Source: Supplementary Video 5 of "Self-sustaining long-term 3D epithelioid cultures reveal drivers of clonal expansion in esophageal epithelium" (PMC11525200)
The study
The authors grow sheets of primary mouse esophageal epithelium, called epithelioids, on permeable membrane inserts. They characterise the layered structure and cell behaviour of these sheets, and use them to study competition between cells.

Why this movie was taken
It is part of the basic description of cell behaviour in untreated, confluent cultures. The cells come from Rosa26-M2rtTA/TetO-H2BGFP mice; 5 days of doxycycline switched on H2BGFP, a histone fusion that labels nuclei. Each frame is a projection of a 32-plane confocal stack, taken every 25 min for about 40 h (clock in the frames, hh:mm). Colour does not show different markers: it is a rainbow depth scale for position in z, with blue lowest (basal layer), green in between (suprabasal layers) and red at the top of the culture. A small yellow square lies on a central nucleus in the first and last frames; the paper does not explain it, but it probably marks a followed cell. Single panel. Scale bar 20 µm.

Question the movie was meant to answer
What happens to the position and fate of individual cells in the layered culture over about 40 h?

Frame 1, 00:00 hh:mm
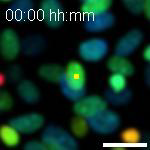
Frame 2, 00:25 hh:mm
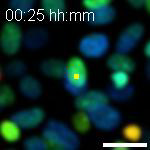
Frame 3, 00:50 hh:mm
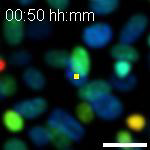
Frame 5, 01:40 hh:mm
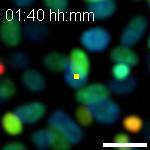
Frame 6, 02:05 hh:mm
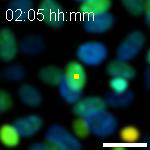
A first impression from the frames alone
A low-lying nucleus enlarges, does not divide, and reads higher than its initially similar neighbour. At 00:00-02:05 this nucleus is a deep oval about 14 µm long, at about the depth of the basal nuclei to its left. From about 20:00, and clearly at 28:45-30:25, it is a rounder nucleus about 16-17 µm across with bright foci. It reads higher than the adjacent left nucleus, which stays deep, and partly overlaps it. The notes found no basal cell clearly rising, and this one was not followed. Growth without division while nearby cells divide could be a delaminating cell with an enlarging nucleus, a G2-held cell, or endoreplication. Overlap of two weak nuclei is a serious alternative, because superficial signal partly obscures it from 06:40.

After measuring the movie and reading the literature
A large nucleus that neither divides nor clearly rises
One unusually large nucleus in a cultured sheet of mouse esophagus lining goes 40 hours without dividing; most of its apparent growth comes from being partly hidden at the start, and although its depth colour shifts slightly upward it stays within the range of nearby nuclei that divide.

The decisive tests, 3D volume, true height and DNA content, cannot be run on a depth-coloured projection, so no cause can be established. What follows concerns one nucleus.

It is followed continuously and never divides (1 of 1), while several neighbours do. It is large: about 160-195 µm2 in outline, against at most 117 µm2 for cleanly isolated nuclei in this movie, 121 in Video 3 and 150 in Video 4. Those samples omit overlapped nuclei, and its left neighbour is also large, about 170 µm2.

The enlargement mostly disappears on inspection. In early frames part of the nucleus lies beneath a green nucleus, and the blue channel shows it continuing there. Allowing for this, its long axis is already 16-17 µm at 02:05-06:15, where the reader had 14 µm at 00:00-02:05. The outline then grows 1.1-1.2-fold (1.3-fold from frames 1-2). The one control nucleus, which later divided, gained 1.13-fold by one method and nothing consistent by another, so growth of this size is near method error.

The higher reading is real but small. Against five reference nuclei the depth hue moves upward relative to four by frames 41-53, by 0.03 to 0.10, and not relative to a nucleus that divided at 26:15 (a check agrees). After that division the large nucleus is level with two of four new daughters and reads higher than the other two. Since the paper finds proliferating cells only in the basal layer, it stays within the hue range of dividing nuclei. Early delamination is possible and not shown.

There is a confounder. From frame 16 a body at the top of the culture sits over the nucleus, and a deep-coloured patch accompanies it until about frame 50. Pressing or shading by that body is inference. The hue gaps are widest in this period, but the outline stays large after it leaves.

The best account, about 60%, is a large undivided nucleus, part hidden at first, that grows little and shifts slightly within the basal range. Why it is large is unknown: G2 or polyploidy is possible, but the colour scale governs brightness, so histone signal cannot report DNA.

The paper prints this field in Fig. 2k as an example of shedding, without comment on this nucleus, and reports basal exit in general. Keratinocyte polyploidy with differentiation is known from human skin. Video 4 has one comparable large deep nucleus. The raw stack and DNA content with KRT14/KRT4 staining would decide; until then interest is low.

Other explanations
1. Early delamination with an enlarging nucleus, about 20%. For: hue shift against 4 of 5 references; higher than 2 of 4 daughters and the left neighbour. Against: flat against the pre-mitotic nucleus; never outside the range of dividing nuclei; the gap does not keep growing after frame 40.

2. Two superimposed nuclei making one outline, about 10%. For: two-tone look at frames 17-50. Against: the deep patch follows the red body; one smooth outline, separate from the left nucleus, at frames 70-96.

3. Endoreplication during the movie, about 5%. Against: small outline gain, near method error; no DNA measure.

4. Wrong identity over time, about 5%. Against: continuous contour.

Separate question, why it is LARGE: long G2, 4N or polyploid state, perhaps 40%, compatible with any of the above. For: 160-195 µm2 and no mitosis. Against: the depth scale sets colour and brightness (dark at the bottom), so H2BGFP cannot stand in for DNA; the neighbour is large too; a flat nucleus would look the same.

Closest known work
PMC3004957 (opened in passages): differentiating human epidermal keratinocytes keep replicating DNA, fail mitosis and become polyploid; nuclear volume correlates with DNA content and differentiation. Same: large undividing keratinocyte nuclei. Differs: human skin, DNA measured; polyploid nuclei suprabasal, never basal. Left as new: at most one undivided large nucleus in mouse esophageal culture followed live for 40 h.

PMC8163813 (opened in passages): time-lapse evidence of basal-cell delamination in embryonic mouse skin. Same: possible exit without division. Differs: exit is not shown here.

PMC12450470 (abstract only): cell volume and differentiation in cultured human keratinocytes.

PMC11525200 (source): basal exit and shedding reported; nuclear enlargement not mentioned.

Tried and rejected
My first draft called the rise an artefact of field-wide drift. That leaned on one pre-mitotic nucleus and its 2 daughters; it left out the 2 other daughters in a check, which read deeper. Five references show the drift is not uniform and the hue shift is small but present, so the claim is withdrawn. Single-ellipse fits jumped between 94 and 300 µm2; joint fits at frames 47-72 failed. Early reference seeds partly missed their nuclei (deepR, LLgreen, topbasal on its edge); auto-tracking of deepR and leftfaint failed and TRoval switched nucleus; a check uses corrected hand points checked on the frames. The rho of -0.57 for big minus left is inflated by autocorrelation and one chosen neighbour; the same test against deepR gave -0.09, with a poor track. Integrated H2BGFP was rejected as a DNA proxy because the colour scale sets brightness. Shared hue jumps (frames 4, 11, 28, 41, 67) are taken as focus shifts.

